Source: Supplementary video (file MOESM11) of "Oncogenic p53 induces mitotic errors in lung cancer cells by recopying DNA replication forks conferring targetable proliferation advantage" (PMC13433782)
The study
The authors compare human lung cancer cells that keep or lose mutant p53 by shRNA, examining DNA replication, ATM signalling, chromosome segregation, and responses to Chk1 and ATM inhibitors.

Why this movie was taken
It belongs to a set in which control (shCT) and p53-depleted (shp53) H1975 cells received vehicle, ATM inhibitor, Chk1 inhibitor or both. Here, mock-depleted H1975 shCT cells, which retain endogenous p53-R273H, received the ATM inhibitor KU-60019 (ATMi; 1 µM for 24 h before imaging, per the figure legend). Cells stably express GFP-tagged histone H2B (green, chromatin). The left panel is GFP alone; the right appears to be the same field with GFP over transmitted light. The figure legend gives 5 min per image, but the methods also mention 3 min, so the interval is uncertain. No clock or scale bar is visible in the frames seen.

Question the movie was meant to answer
How do individual control H1975 cells behave in interphase and mitosis, and what becomes of them, when ATM is inhibited?

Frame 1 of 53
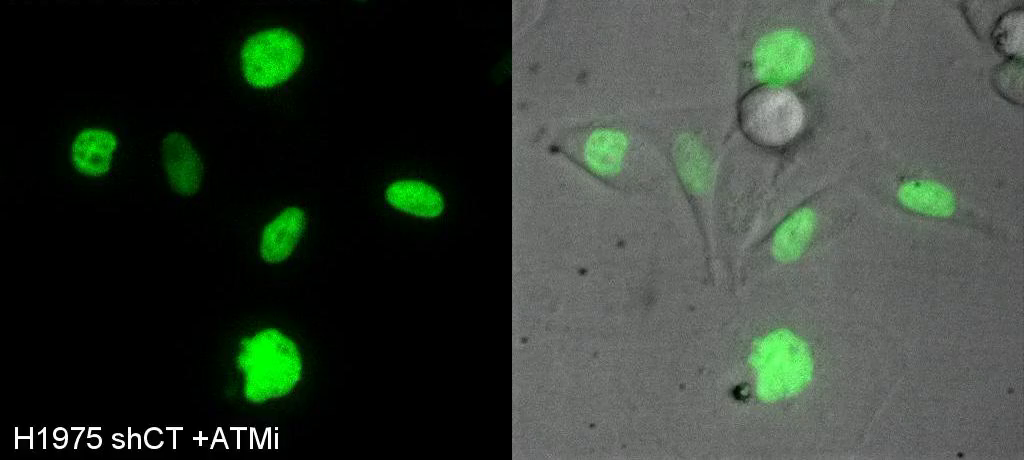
These are H1975 lung adenocarcinoma cells, and H2B-GFP in their nucleosomes reports chromatin state: diffuse within a smooth nucleus in interphase, condensed into chromosomes in mitosis. Normally ATM, activated mainly by double-strand breaks, signals through Chk2 and other targets to slow the cycle and promote repair, while ATR-Chk1 handles much of the response to stalled forks. These cells keep p53-R273H, a DNA-contact mutant that has largely lost normal p53 transcriptional activity, so p53-p21 arrest is probably weak. After a day of KU-60019, the movie asks whether cells still enter mitosis, segregate chromosomes cleanly and survive.

At the start, most labelled cells are in interphase: five have rounded or oval nuclei without condensed chromosomes, several sit in flat, spindle-shaped bodies, and the notched nucleus shows dark holes that are probably nucleoli. The dimmer nucleus probably expresses less H2B-GFP. One cell differs, with a large, very bright, lobed nucleus. It may be polyploid after an earlier faulty division, but early chromosome condensation is possible, and saturation hides its chromatin texture. A round cell lacking detectable GFP, beside the uppermost nucleus, could be mitotic, poorly attached or dying. One frame cannot attribute any of this to ATM inhibition.

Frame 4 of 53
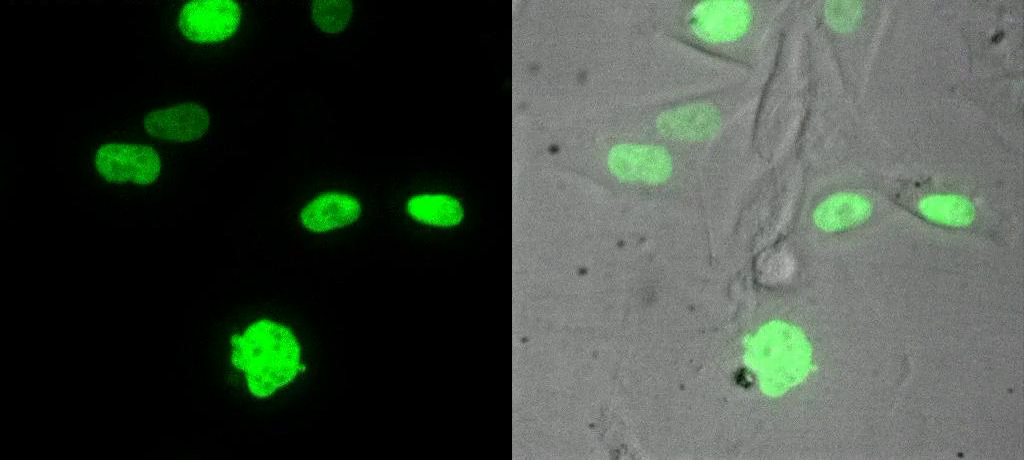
The unlabelled round cell completes division, despite ATM inhibition: it gives way to two touching round cells, which move apart, and one flattens into an elongated body while its sister stays rounded. This favours the mitotic reading of the first note over dying or detached. Daughters normally respread as they rebuild focal adhesions after mitosis, but without H2B-GFP we cannot judge how cleanly its chromosomes segregated. Respreading and nuclear displacements this large within three intervals make me suspect spacing longer than 5 min.

The lobed nucleus keeps its shape and now shows several dark holes, probably nucleoli. That makes early mitosis less likely and a persistently misshapen, perhaps polyploid, interphase nucleus more likely. A small H2B-positive body appears beside it, then lies at its margin, probably a micronucleus or chromatin fragment; its origin was not seen. The other labelled cells migrate in interphase. The rightmost nucleus looks brighter and more compact, but one frame cannot establish mitotic entry.

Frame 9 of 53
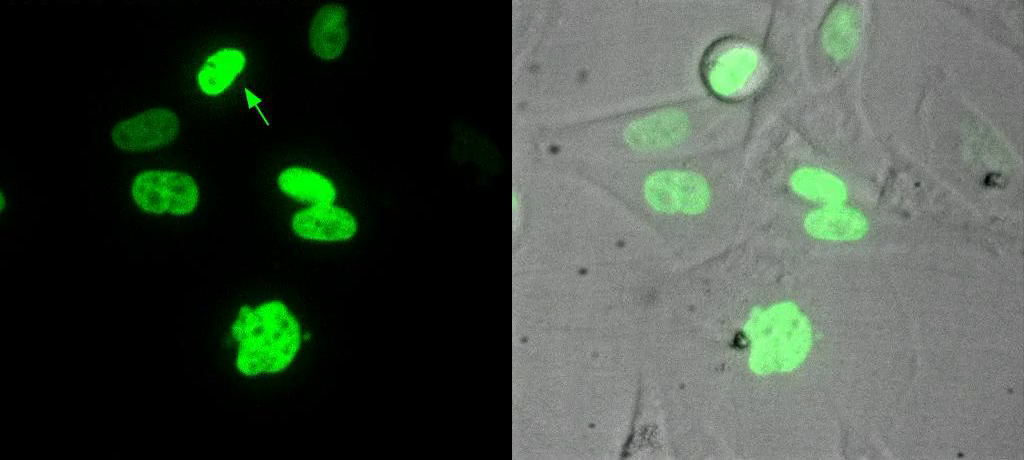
The cell with the uppermost nucleus rounds up, probably entering mitosis despite ATM inhibition. It was still attached with a smooth nucleus until the last interval, then became a refractile sphere around a smaller, brighter, kidney-shaped nucleus, which the authors mark with an arrow. In mitotic entry, Cdk1-cyclin B drives adhesion disassembly and RhoA-dependent cortical contraction while chromosomes condense. Dark holes, probably nucleoli, and an intact outline would fit prophase before envelope breakdown, but saturation hides chromosome threads. Early apoptotic shrinkage remains possible; a metaphase plate would settle it.

The rightmost nucleus stays oval and now touches its neighbour. They were separate beforehand, so these are meeting cells, not daughters, and its earlier compaction was not mitotic entry. A jump of more than a nuclear length in one interval strengthens my doubt about 5-min spacing. The lobed nucleus keeps its nucleoli, supporting interphase, and its small H2B-positive body persists. The rounded unlabelled daughter is no longer distinct, consistent with respreading.

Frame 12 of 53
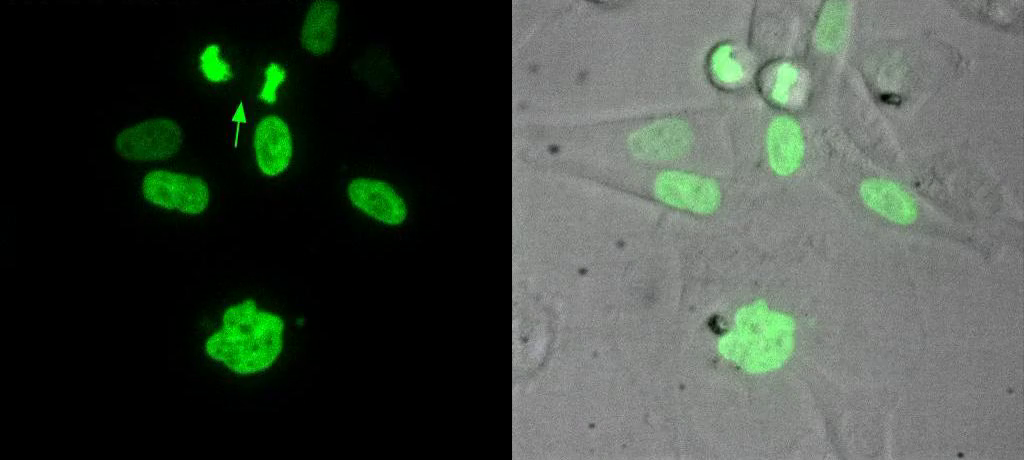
The arrowed cell completes chromosome segregation despite ATM inhibition, settling the last note's question: its rounding was mitotic entry, not apoptosis. The nucleus gives way to a dense, ragged-edged chromosome band, probably a forming metaphase plate. It then becomes a rounder, scalloped mass, perhaps the plate turned face-on as the spindle rotates, though incomplete alignment is possible. By the current frame two compact H2B-positive masses occupy separate round bodies, so cleavage is well advanced and this is late anaphase or telophase. This implies that the spindle checkpoint was satisfied, releasing APC/C-Cdc20 to trigger cohesin cleavage.

No bridge or lagging chromosome is visible, but anaphase itself fell between frames. Prophase to cleavage within three intervals would be only 15 min at 5-min spacing, unusually fast for human cells, so the real interval is probably longer.

Rounding alone does not mean mitosis here: a faintly labelled cell carrying a dark particle also rounds up, then flattens within one interval, its multilobed nucleus never condensing. The two touching cells migrate apart with intact interphase nuclei. The lobed nucleus changes outline but remains in interphase, its small H2B-positive body still nearby.

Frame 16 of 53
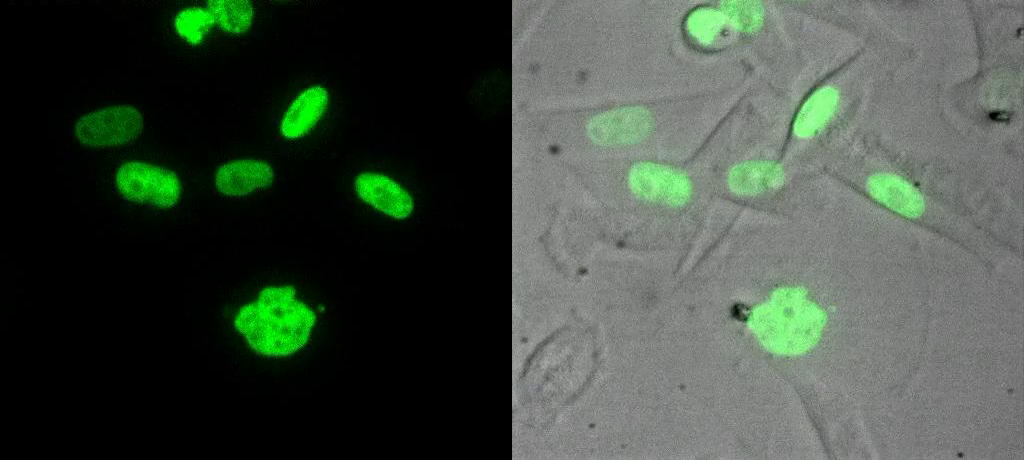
Both daughters leave mitosis and begin rebuilding interphase nuclei, but out of step. One daughter's chromatin changes from a compact mass into a larger, dimmer, grainy nucleus, and its cell is no longer sharply spherical. Its sister stays rounded around a smaller, brighter, crescent-shaped mass. As Cdk1 activity falls and phosphatases reverse mitotic phosphorylation, chromosomes normally decondense, the nuclear envelope reforms and adhesions return. The lag probably reflects uneven respreading, with the flatter nucleus looking dimmer; it does not itself show unequal DNA inheritance. I see no bridge or micronucleus, so ATM-inhibited cells can finish an apparently balanced division, though the overlap and saturation could hide small errors.

Of the two nuclei now below the daughters, the brighter belongs to one of the cells that touched and parted earlier, and it ends narrow in a spindle-shaped body. The dimmer, notched one appears within one interval, most likely the cell last seen at the upper edge, so neither needs another division.

The lobed nucleus stays in interphase with its nucleoli. Its small H2B-positive body swings out by nearly half a nuclear diameter and comes back, so it is not attached to the nucleus, though both could share one broad cytoplasm.

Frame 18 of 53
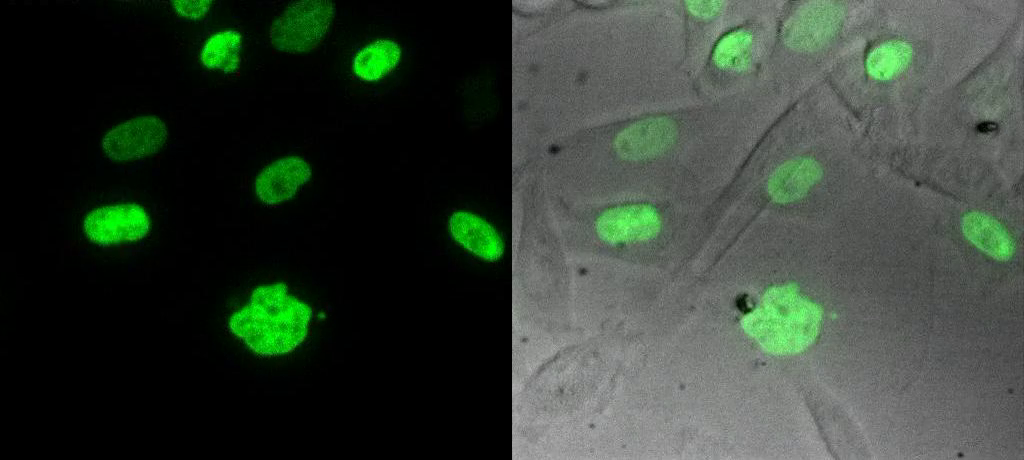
The lagging daughter now follows its sister out of mitosis. Its cell loses the refractile, spherical profile and begins to respread, while its compact H2B-positive crescent loosens into a textured nucleus with a dark hole, probably a re-forming nucleolus. This supports delayed exit rather than arrest or death. The new nucleus is uneven, however, with small lobes bulging from one side. They may be chromosomes not yet gathered under one envelope, a common transient in telophase, or chromatin that lagged in anaphase and could become a micronucleus. My earlier "apparently balanced" reading is therefore less secure.

The sister is probably the small nucleus cut by the upper edge. The large, dim nucleus nearby enters from outside the field and looks too big to be a daughter.

The other labelled cells migrate in interphase, sometimes reversing direction. The lobed nucleus barely moves and keeps its nucleoli and adjacent H2B-positive body, showing neither mitosis nor fragmentation.

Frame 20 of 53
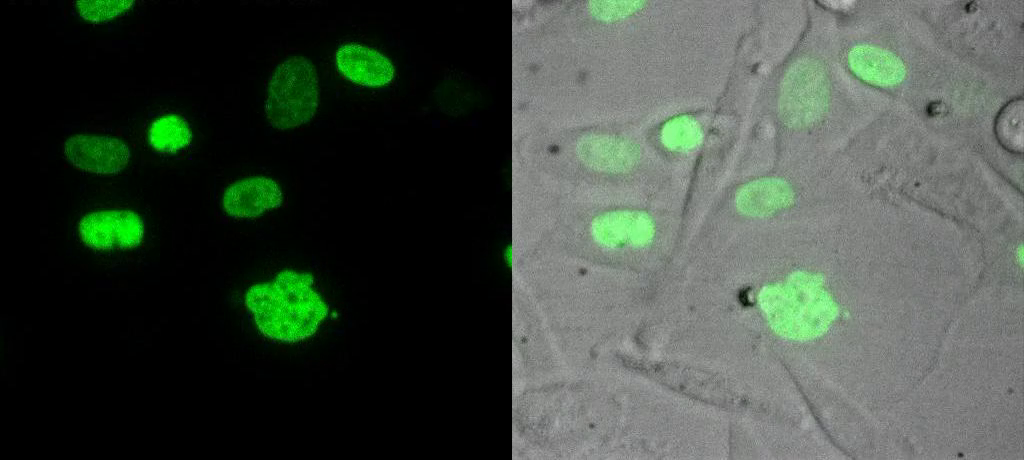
The late daughter first gathers its chromatin into one interphase nucleus, then seems to contract it again. The side lobes merge into a larger, dimmer, angular nucleus with a clear hole, probably a nucleolus, favouring ordinary telophase reassembly over lagging chromatin; no separate micronucleus is visible. For one frame its probable sister is also wholly in view as a smooth oval, and their total H2B-GFP differs by only about 4%, which supports balanced segregation at this resolution.

One interval later, the best match for the late daughter is a small, bright, scalloped nucleus almost two nuclear lengths away, though that jump leaves its identity uncertain. If it is the same cell, its nuclear outline shrinks by about 40% while total H2B-GFP does not fall, so the chromatin has been packed tighter rather than lost, probably because incomplete respreading let the nucleus round up. The surrounding body is small but not refractile, arguing against mitotic rounding; early apoptotic condensation remains possible, but no fragments or blebs are visible.

The sister is leaving across the upper edge. The oblong interphase nucleus shows a deeper cleft, likely a fold rather than division. The lobed nucleus still has its nucleoli and small H2B-positive body. A round, unlabelled cell appears at the edge and could be mitotic or detached.

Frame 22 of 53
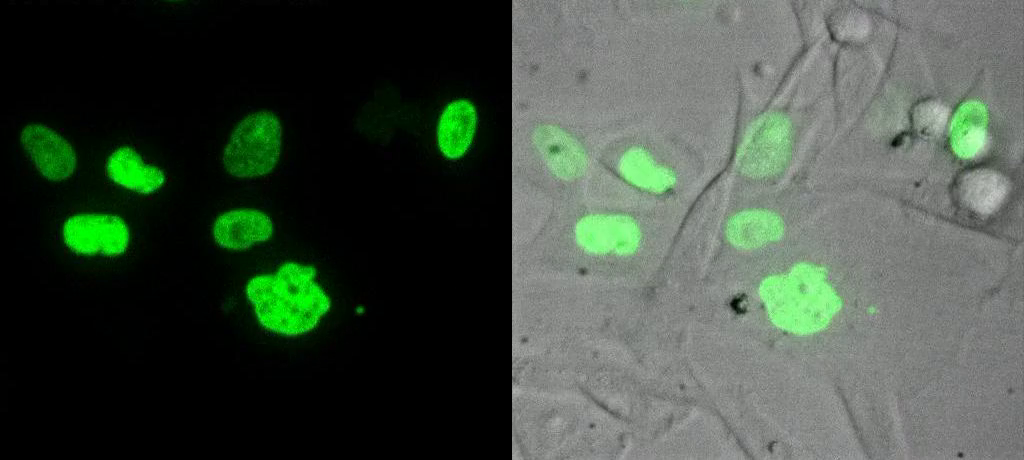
The late daughter is probably respreading in G1. Its nucleus opens from a small, scalloped disc into a longer, bent one, and that form persists in a flattened cell. Expansion without fragmentation or blebbing argues against the early apoptosis I raised, and supports brief rounding of a poorly spread cell, if this is the same cell. The deep bend may come from uneven lamina rebuilding or cytoskeletal pressure; it does not prove missegregation. Its presumed sister has almost left the field.

The small H2B-positive body moves steadily away from the lobed nucleus, to about half a nuclear width, so the two are not rigidly joined. It may be a micronucleus drifting in this cell's broad cytoplasm, but a fragment outside the cell is now more plausible. The lobed nucleus keeps its nucleoli, and the cleft nucleus does not divide.

Several round, unlabelled cells now lie near an oval interphase nucleus. They could be mitotic, newly divided or detaching; without H2B-GFP I cannot tell.

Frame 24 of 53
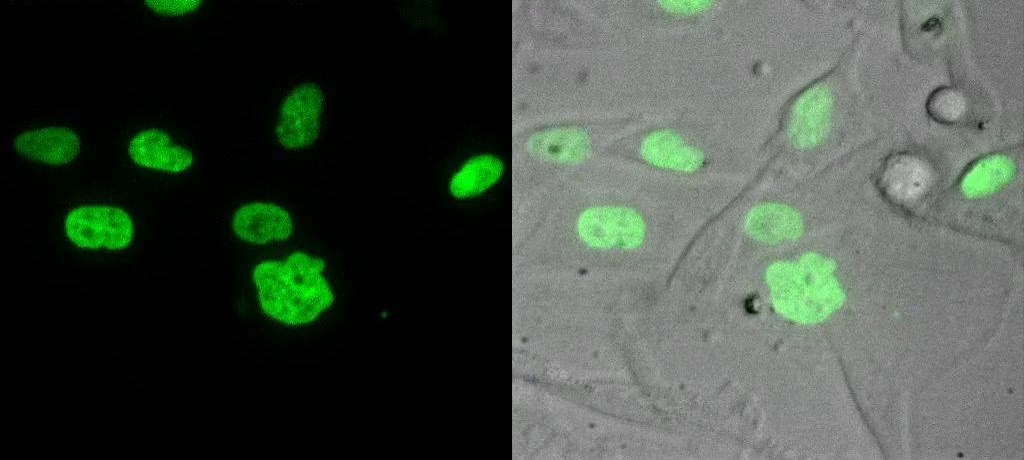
The labelled cells stay in interphase and migrate, with no new mitosis or death despite ATM inhibition. The cell with the oval central nucleus moves as a polarised spindle, trailing a long tail. Its nucleus becomes narrower, probably squeezed by actomyosin and the elongated cell body rather than by chromosome condensation, since the chromatin stays diffuse.

The late daughter keeps a bent but single nucleus whose grainy texture is now visible, supporting G1 with a lasting shape defect. Its dimming is not clear evidence of decondensation, because the cleft nucleus dims too, revealing nucleoli that confirm interphase. The nucleus reappearing at the upper edge is probably the other daughter returning.

The small H2B-positive body fades and drifts still farther from the lobed nucleus, further weakening the micronucleus reading in favour of a loose fragment. The round, unlabelled cells shift position and separate from the nearby labelled cell, but show no clear cleavage or respreading; mitosis and detachment both remain possible.

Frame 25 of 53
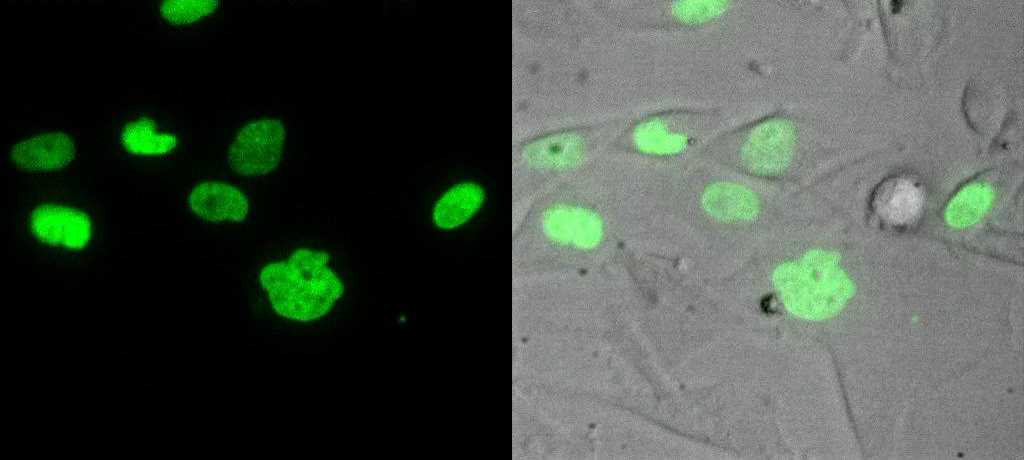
The late daughter's nucleus contracts again, becoming smaller, brighter and more sharply notched, with a small knob at its upper edge. Its cell body stays elongated and attached, so this is probably a second bout of nuclear retraction and folding in a migrating G1 cell, with H2B-GFP packed into a smaller outline. Early apoptotic condensation is again possible, but there are no fragments or blebs, and the last contraction reversed.

The cleft nucleus also brightens, hiding its nucleoli, but shrinks only slightly in a cell that has not rounded. Prophase or a thicker, contracted nucleus could each explain that; rounding would favour mitosis. Neighbouring nuclei do not brighten alike, so illumination alone is unlikely.

The spindle cell's nucleus widens again as the cell moves, supporting mechanical squeezing earlier. One unlabelled round cell is replaced by a flatter outline nearby, probably respreading; the larger one stays round and undivided. The small H2B-positive body drifts farther from the lobed nucleus.

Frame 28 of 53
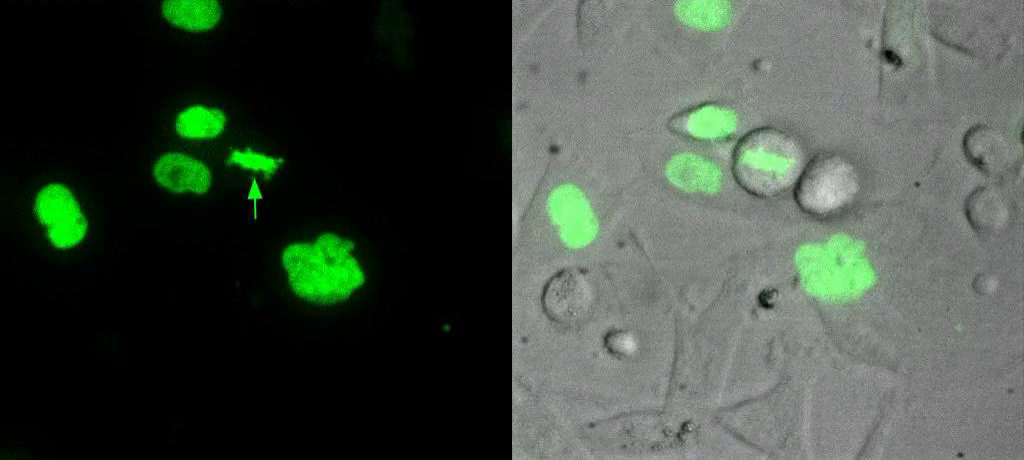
A second labelled cell enters mitosis and aligns its chromosomes despite ATM inhibition. Its large, dim nucleus still has smooth chromatin when first arrowed; next, the cell is spherical and its H2B-GFP has broken into bright clumps around dark gaps, marking late prophase or early prometaphase. Cdk1 and condensins probably drive this compaction, before spindle microtubules capture kinetochores and gather the chromosomes into the dense plate now seen edge-on. Small knobs at its edges could be chromosome arms or late-congressing chromosomes; anaphase will be the better test. Going from smooth chromatin to a plate in two intervals again suggests more than 5-min spacing.

The cleft nucleus neither rounds nor condenses, weakening the prophase reading. The late daughter's nucleus reopens, then shortens and brightens without fragmenting, supporting reversible deformation over apoptosis.

The large unlabelled round cell briefly becomes irregular, then rounds beside the mitotic cell, so loose attachment seems likelier than prolonged mitosis, though its identity is uncertain. The lobed nucleus stays in interphase.

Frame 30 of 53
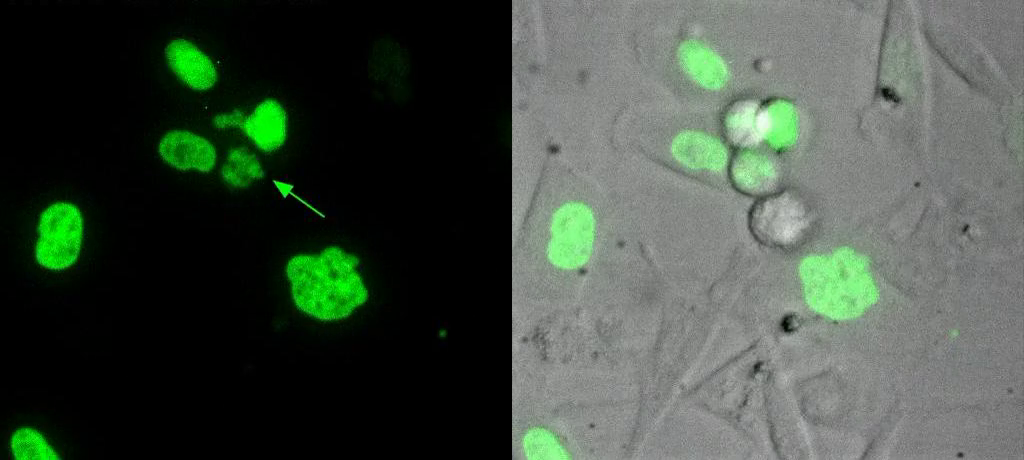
The second mitotic cell segregates its chromosomes and starts rebuilding nuclei, again despite ATM inhibition. Its metaphase plate gives way to two well-separated chromatin bands in neighbouring round bodies, so checkpoint release, anaphase and most of cleavage fit within one interval. The lower daughter's band then expands into a dimmer, lobed nucleus with dark gaps, as expected when chromosomes decondense and envelope patches join in telophase or early G1.

The upper daughter's chromatin abuts the earlier late daughter's nucleus. That contact probably reflects overlapping cells rather than a bridge, and no thread links the new sisters, but the overlap prevents a fair comparison of their DNA or a search for small errors.

The late daughter's nucleus elongates, then becomes compact and very bright in a now rounded body. Its outline stays smooth, so another shape change is likelier than mitosis or apoptosis, though neither is excluded. The cleft nucleus shows its nucleoli again, confirming interphase.

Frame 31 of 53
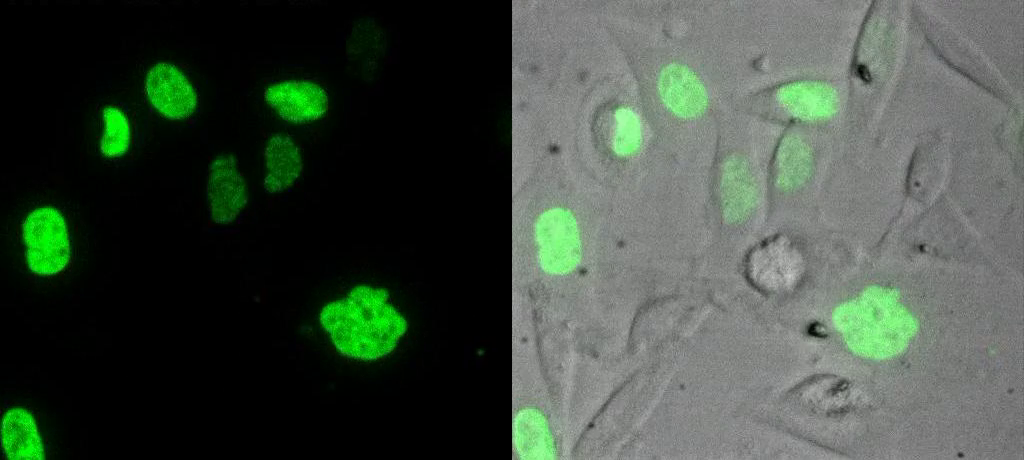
Both daughters of the second division have left mitosis and are probably in early G1, despite ATM inhibition. Their chromatin has decondensed into two dim, finely grained nuclei lying side by side in flattened bodies. Their total H2B-GFP differs by less than about 10%, so segregation looks balanced at this resolution. The upper daughter's nucleus no longer abuts its bright neighbour, which supports overlap rather than a bridge, and I see no connecting thread or separate micronucleus. Each nucleus keeps a small bulge at one end, perhaps from uneven envelope reassembly; small errors remain possible. Going from round bodies to flat cells in one interval again argues for spacing longer than 5 min.

The bright late daughter is probably the oval nucleus now in a spread, spindle-shaped cell, supporting reversible contraction over apoptosis. The small notched nucleus that lay beside the dividing cell has probably moved away and become the small, bright crescent in a partly rounded cell. Retraction or mitotic entry could explain that; this match is uncertain after such a jump. The larger cleft nucleus stays in place with its nucleoli and is in interphase. The large unlabelled cell stays round with a roughened edge, and the lobed nucleus remains in interphase.

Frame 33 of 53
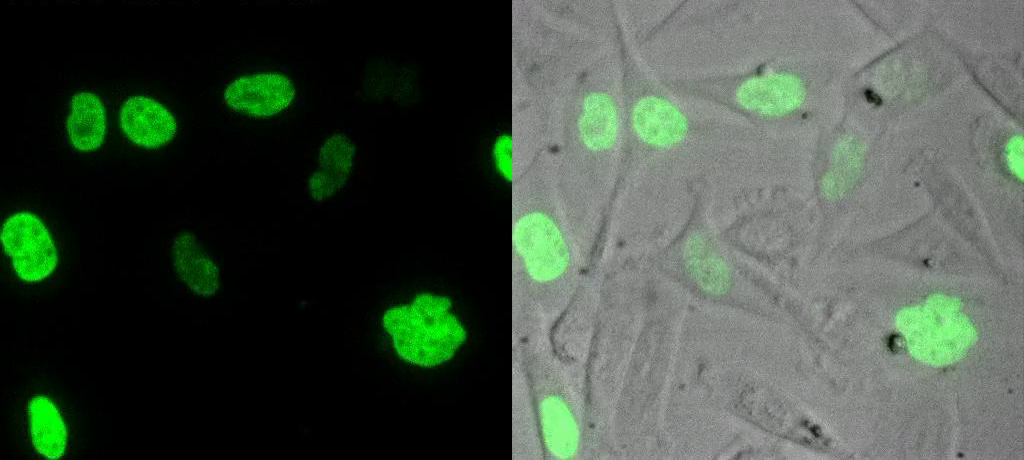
The two newest daughters move apart as spread G1 cells, but their nuclei now differ in shape. One becomes a smooth elongated oval, while the other, already bulged at one end, develops a waist and a small terminal lobe. The lobe appears continuous with the rest of the chromatin, so uneven lamina rebuilding or squeezing during migration seems likelier than a separate micronucleus, though an overlapping micronucleus is possible.

The cell with the bright crescent respreads, and its nucleus opens into a dimmer, grainy oval. This rules out the mitotic entry I considered and shows reversible retraction. The large unlabelled round cell also shrinks in profile, then probably flattens into a cell with a scalloped margin; no pair of daughters is evident, favouring reattachment over division or death.

The lobed cell migrates faster yet stays in interphase, carrying an adjacent dark particle with it. Its former H2B-positive neighbour, by now about a nuclear diameter away, is last seen close to the edge of the field and has probably passed out of view rather than broken down; that separation still fits a loose fragment. Another labelled nucleus enters from outside the field.

